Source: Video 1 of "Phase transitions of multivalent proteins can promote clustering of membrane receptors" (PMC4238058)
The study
The authors rebuild part of a signalling pathway from purified proteins, without cells. Nephrin is an adhesion receptor of kidney podocytes; when phosphorylated, its cytoplasmic tail binds the adaptor Nck, which in turn binds the actin regulator N-WASP. They attach the tail to a flat synthetic lipid bilayer on glass and study how the proteins behave at this membrane.

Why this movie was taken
It is part of the basic description of the system. The bilayer is DOPC lipid with 1% nickel-chelating lipid, which holds the His-tagged human Nephrin tail, phosphorylated on three tyrosines and labelled with Alexa488 (green; brightness reports the amount of Nephrin at the membrane). Imaging begins immediately after adding 1 µM Nck and 1 µM of an N-WASP fragment; neither is seen in this channel. Single panel, looking onto the bilayer, one image per minute, 11 frames. Matching stills are TIRF images; the caption does not name the mode for the movie. No clock or scale bar is printed; the Nephrin density is not stated.

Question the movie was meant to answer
Does the distribution of Nephrin on the membrane change after Nck and N-WASP are added, and if so, how and when?

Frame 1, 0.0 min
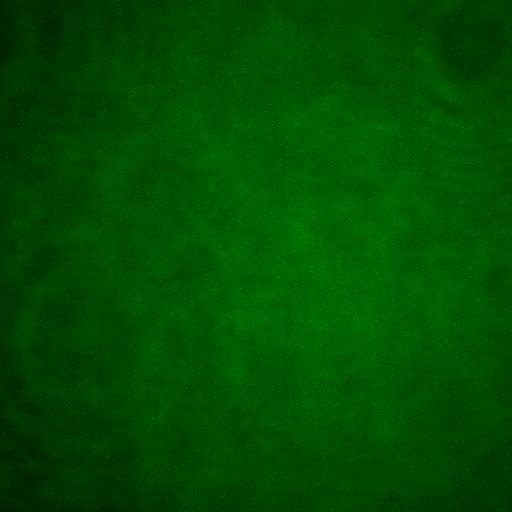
Phosphorylated Nephrin tails are spread over the bilayer as an even, unclustered layer, just as Nck and the N-WASP fragment arrive from solution. Each tail is held by its His-tag on a nickel-chelating lipid, so it should drift sideways with that lipid in fluid DOPC, although a single frame cannot show this movement. The three phosphotyrosines are docking sites for the single SH2 domain of Nck, and the three SH3 domains of Nck bind proline-rich motifs in N-WASP. Because Nck and N-WASP each offer several binding sites, one N-WASP can bridge Ncks on different Nephrins. In podocytes this chain links the adhesion receptor to Arp2/3-driven actin assembly; here there is no actin or cell, so any reorganization must come from these proteins and the membrane.

Related multivalent proteins, including these, are known to form droplets in solution. The experiment asks whether similar crosslinking can gather receptors confined to a plane. So far Alexa488-Nephrin shows no discrete puncta, even in the close-up; the broad shading and fringes probably reflect uneven illumination. Binding may already have begun, but Nck and N-WASP are unseen, and complexes too small to resolve would still look uniform.

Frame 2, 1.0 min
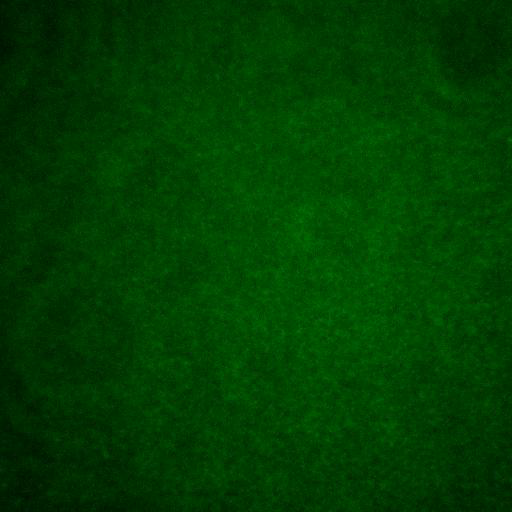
Nephrin is probably starting to lose its even spread within the first minute: a faint, fine-grained mottling now runs through the layer, where before there was only smooth, broad shading. The grains are small, low in contrast and scattered over much of the membrane, as expected if Nck and N-WASP link nearby tails into many small assemblies at once, without waiting for a rare nucleus. Joining needs only short sideways drifts of lipid-anchored Nephrin, so a minute is ample time. None is yet a discrete, bright cluster, and a slight focus change could also sharpen the texture; growth of these grains in later frames would settle it.

The layer is also somewhat dimmer overall. Clustering moves Nephrin without removing it, so the dimming needs another cause, such as bleaching, quenching of crowded Alexa488, some tails leaving their nickel lipids, or a focus or illumination change; this channel cannot separate them.

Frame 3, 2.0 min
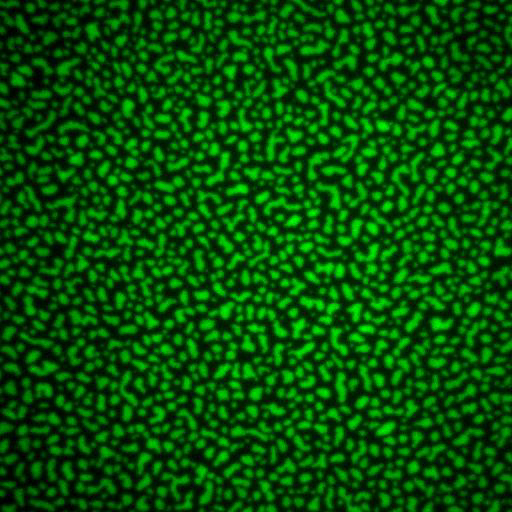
Nephrin has separated into dense clusters and depleted membrane within one minute, as Nck and N-WASP probably crosslinked enough tails to cross a threshold for phase separation. Alexa488-Nephrin is now brighter in the clusters than in the former layer and much dimmer between them, as expected if lipid-anchored tails drifted sideways into the clusters. The preceding minute of near-uniformity probably reflects Nck and N-WASP reaching the membrane and building up links.

Clusters appear together across the whole field, closely and fairly evenly spaced, which fits widespread instability or very dense nucleation, each cluster draining Nephrin from its surroundings. Many are bent or elongated, perhaps neighbours caught merging or pieces of a broken network; rounding up later would indicate fluidity.

The earlier mottling was probably a weak precursor. Single grains cannot be followed, but about half of the brightest mottled membrane now lies inside clusters, against about a quarter of the darkest. Total Alexa488-Nephrin signal has also risen by about 30%, which argues against lasting Nephrin loss as the cause of the earlier dimming. Sideways gathering alone cannot explain that rise; focus, illumination or dye brightness may have changed.

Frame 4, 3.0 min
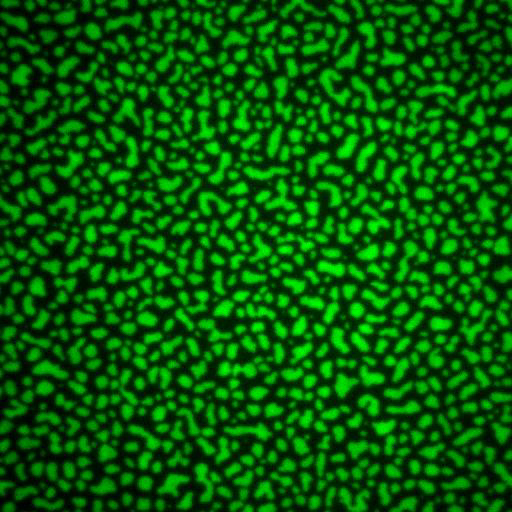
The Nephrin assemblies have moved from forming to coarsening: fewer, thicker and more widely spaced clusters now share the membrane, while the regions between them stay depleted. Neighbouring clusters are probably fusing. In the close-up, a row of short separate pieces has become one long, bent cluster, and new branched shapes look like recent contacts. Other thin, curved threads have become short, stout rods near the same place, the first sign of the rounding that would indicate fluidity. Nephrin-Nck-N-WASP bonds probably break and re-form, letting the assembly flow and shorten its costly boundary.

Cluster number falls by nearly a quarter in this minute. Many clusters remain bent, so merging seems to outpace relaxation, or relaxation is slow. Some tiny clusters have gone and left only depleted membrane, so a few probably dissolved, but far more now overlap a larger successor, which favours fusion. Alexa488-Nephrin is about a tenth brighter within clusters, partly because thicker clusters blur less into their surroundings. The gaps do not dim and the whole layer brightens by about as much, so further packing of tails is not the only explanation.

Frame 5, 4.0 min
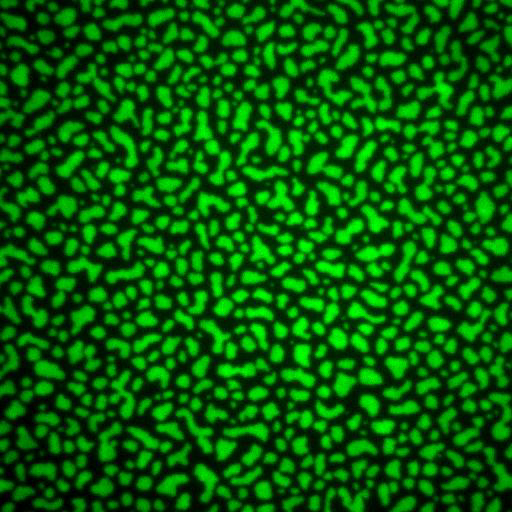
The Nephrin clusters keep coarsening, mainly by fusing with neighbours, and they now relax more clearly like viscous liquid. In the close-up, two adjacent rods have joined into an arch, a string of small pieces has become one smooth bar, and two lobes linked by a beaded bridge now form a continuous dumbbell with a thicker neck. Elsewhere a hook has filled in to a solid oval, and a star and an arch have become compact. This strengthens the earlier hint of fluidity: Nephrin-Nck-N-WASP links probably break and re-form fast enough for boundary tension to pull the shapes in.

Many clusters nonetheless stay in place, recognisably bent or elongated, so relaxation takes minutes and new contacts keep creating irregular shapes. Membrane between clusters remains poor in Alexa488-Nephrin, suggesting that existing clusters are mostly being rearranged, without many new ones forming. Some small clusters may also be dissolving, but fusion is the better-supported route.

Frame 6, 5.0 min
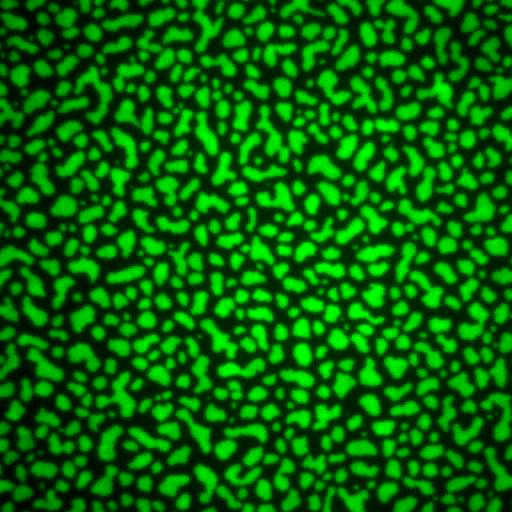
The Nephrin clusters continue to coarsen by fusion and relaxation, with no sign yet that the network is setting solid. In the close-up, a rod has joined the end of a branched cluster, another branched cluster has fused with a small one just below it, and an oval has merged with its lower neighbour into one smooth body. Such contacts probably come from small drifts and shape changes of closely packed clusters.

Meanwhile, the arch and a notched hook have filled into solid forms, a J has straightened into a rod, and a squared cluster has become oval. Concave parts fill in within a minute while long rods largely persist, as expected of a viscous liquid whose larger shapes relax more slowly. Nephrin-Nck-N-WASP links are probably still exchanging.

A few tiny clusters have vanished and left depleted membrane, so they may have dissolved, but mergers are far commoner. Total Alexa488-Nephrin signal rises by about 9%, with clusters, gaps and the clustered area all contributing. Rearranging condensed Nephrin cannot explain this; more Nephrin binding, brighter dye, or a change in focus or illumination could.

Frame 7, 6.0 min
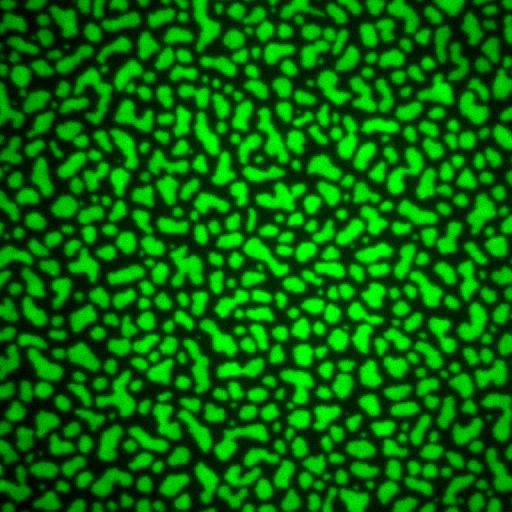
Nephrin clusters keep coarsening by fusion, and this interval catches several contacts at an early stage. In the close-up, two neighbouring clusters are now linked by a thin curved bridge, two ovals share a narrow neck, and a wedge and its neighbour have become a dumbbell. The notched cluster has also taken in a small neighbour. Once edges touch, new Nephrin-Nck-N-WASP links can probably form across the contact, and boundary tension then widens the neck.

Older shapes show that later step: a cluster with a thin tail has smoothed into a stout rod, and a narrow-stalked one has thickened into a wedge. Some isolated rods have barely changed, so relaxation remains slow, perhaps through internal viscosity or drag from the bilayer.

Several tiny clusters persist beside large ones, weakening dissolution as the main route, although it may be slow. Alexa488-Nephrin still brightens slightly, by about 5% over the whole layer and in the gaps as well as the clusters. The clusters are therefore not visibly growing at the expense of the membrane between them.

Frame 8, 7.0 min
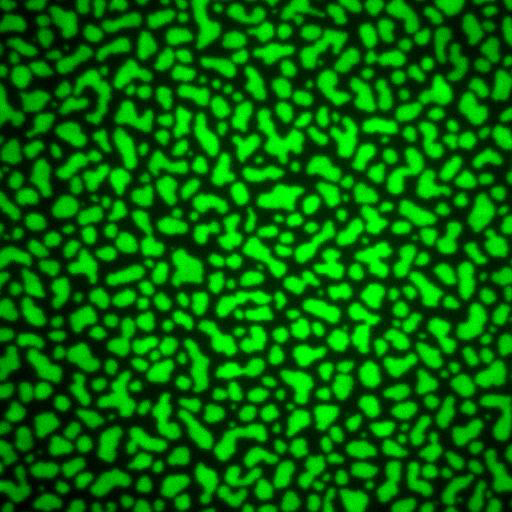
Nephrin clusters go on coarsening by fusion, and their speed of relaxation now seems to depend on size. In the close-up, two short neighbouring clusters have joined and smoothed into one straight bar within this single minute, and two small round ones have become a short block. Larger partners show only the first stage: an oval and a wedge form a dumbbell, and two parallel rods have merged into a branched shape. An older dumbbell and an S-shaped cluster barely change. This is how a viscous liquid would behave, since boundary tension must move more Nephrin-Nck-N-WASP material over longer distances in bigger shapes.

The star-shaped cluster has filled in to a compact mass, so even large clusters still flow. Each fusion probably also shifts cluster edges, creating fresh contacts in this crowded layer.

Several tiny isolated clusters persist, and Alexa488-Nephrin stays similarly bright in clusters and dim between them, so fusion remains the better-supported route.

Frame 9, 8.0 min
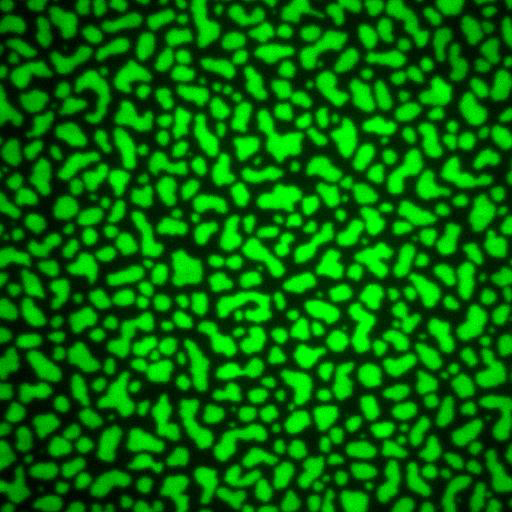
Nephrin clusters are still fusing and flowing eight minutes in, and local shape now appears to matter as much as overall size in setting how fast they relax. In the close-up, a large forked cluster has filled its cleft to become a solid wedge within one minute, the many-armed cluster above has lost its deep notch, and an S has straightened into a bar. Two long dumbbells have hardly changed. This refines the earlier size explanation: boundary tension pulls hardest where the edge is sharply curved, so narrow clefts close quickly, while gently curved necks and long rods linger.

New contacts continue. An oval and its small neighbour have become one smooth body, two little clusters are newly joined, and an arch has fused at one end with the bar beneath it, nearly enclosing a pocket of Nephrin-poor membrane. Nephrin-Nck-N-WASP links are probably still exchanging, as Alexa488-Nephrin brightness stays much the same in clusters and gaps.

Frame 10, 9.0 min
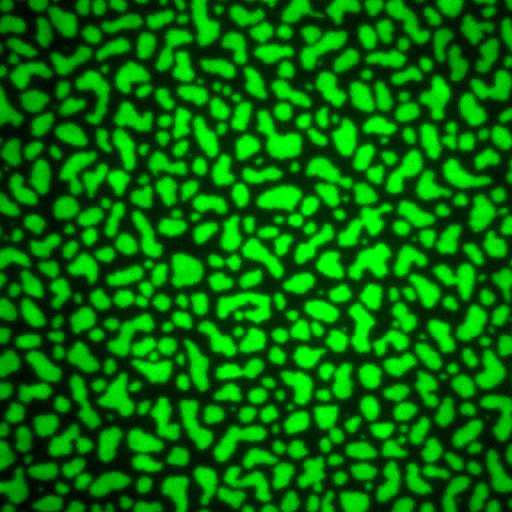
Nephrin clusters are still fusing as fast as they smooth out, which is why the population stays irregular even though each cluster flows like a viscous liquid. In the close-up, the forked cluster shows both at once: its old cleft has closed, while its merger with a small round neighbour has opened a new notch on another side. Beside it, a rod and a small cluster have become a hook, and just above, a small cluster, a lobed one and a rod have linked into a branched chain. These mergers lie close together, so one cluster's shape change may push edges into contact nearby, though single-minute images cannot show the order.

Sharp corners again relax first: the notched cluster is now a smooth oval and a ragged one a rounded block, whereas the long dumbbells persist. Nephrin-Nck-N-WASP links therefore probably still exchange at nine minutes. Tiny isolated clusters survive and Alexa488-Nephrin brightness holds steady, again favouring fusion over dissolution.

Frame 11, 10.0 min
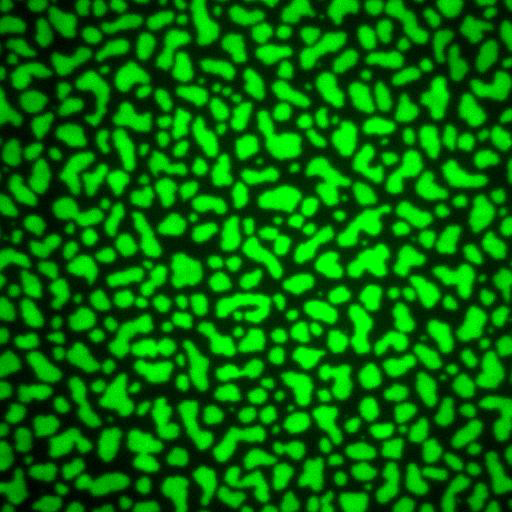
Nephrin clusters are still fusing and flowing at ten minutes, so the assembly has neither set solid nor reached a final arrangement. In the close-up, a long cluster has taken in the small one at its tip and the wedge beneath it, forming a branched body, while an oval and its small neighbour have become a deep hook. Relaxation runs alongside: a hooked cluster has filled its notch, a two-lobed pair is now one smooth oval, and the ragged rod-and-star chain has smoothed, although its thin tail and a nearby long dumbbell persist.

Over the whole movie, Nephrin goes from an even layer to dense clusters between one and two minutes, then coarsens slowly through contacts between neighbours. Nck and N-WASP crosslinks that break and re-form probably explain both cohesion and flow. That exchange is inferred from shape; photobleaching recovery would test it, and omitting either partner would test whether both are needed.

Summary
Phosphorylated Nephrin tails, anchored to nickel lipids in a fluid bilayer, bind Nck through phosphotyrosines; Nck's SH3 domains bind N-WASP, which can bridge several Ncks. Such multivalent links can condense receptors within the membrane plane without actin or a cell. At 0 min Nephrin formed an even layer, and by 1 min a faint mottling that weakly foreshadowed where clusters formed. By 2 min Nephrin had separated across the whole field into dense clusters and depleted membrane. From 2 to 10 min the clusters coarsened from nearly 1,000 to about 340, mainly by neighbours touching and fusing. Coarsening slowed: cluster number fell by nearly a quarter in the first of these minutes and by about 5% in the last. Notches and small merged pairs smoothed within a minute or two, while long dumbbells lingered, as in a viscous two-dimensional liquid. Fusion kept making irregular shapes as older ones relaxed, so the layer was still rearranging at 10 min. Crosslinks that break and re-form probably allow this flow, but neither partner was seen directly.

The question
Yes, Nephrin's distribution changes profoundly: an even layer becomes dense clusters separated by depleted membrane. The movie clearly answers whether, and to within a minute when. Frames at 0 and 1 min show no discrete clusters; the 2 min frame shows them everywhere; frames from 3 to 10 min show coarsening. How is answered partly. Successive frames support sideways gathering, then fusion and shape relaxation, but the initial step falls between images. Total signal dips by a fifth at 1 min, then rises by more than 40% between 2 and 10 min, most of it by 6 min, so brightness alone cannot show how much Nephrin was gathered and how much was newly bound or simply imaged more brightly. A companion movie of the same mixture clusters and coarsens with nearly constant total signal, so coarsening does not require that rise. The movie alone does not show that both Nck and N-WASP are required, that they enter the clusters, or that molecules exchange. Those points need single-protein omissions, labelled partners and photobleaching recovery.

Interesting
1. Clusters appear almost together, closely spaced, after at least a minute without discrete clusters, and the brighter mottling at 1 min tends to lie where they form. This could mean a crosslinking threshold followed by spinodal-like separation, or dense nucleation. In a later reconstitution with twice as much Nck, clusters formed immediately on addition (PMC9361016), which would fit a threshold reached sooner, though other conditions differed too. Confidence is moderate for a threshold, low for the mechanism. Imaging every second while varying Nephrin density and Nck and N-WASP concentrations would test it.

2. Tiny clusters survive for minutes beside large ones; after 5 min almost none vanishes without merging. Nephrin may therefore transfer slowly through the dilute membrane, or boundary tension may be low. The persistence is clear; the cause is uncertain. Tracking isolated small clusters, and photobleaching whole clusters to measure exchange, would separate these.

3. Some shapes barely relax: a long dumbbell lasts from 7 to 10 min, and a curved cluster still partly encloses depleted membrane from 8 to 10 min. High viscosity, bilayer drag, glass pinning or gradual hardening could explain this. Confidence in any one is low. Comparing relaxation times by size and age, on different supports, would help. Clusters in the companion movie sometimes divide, but no clear division was found here after 5 min; whether network shape or pinning makes the difference is unknown.

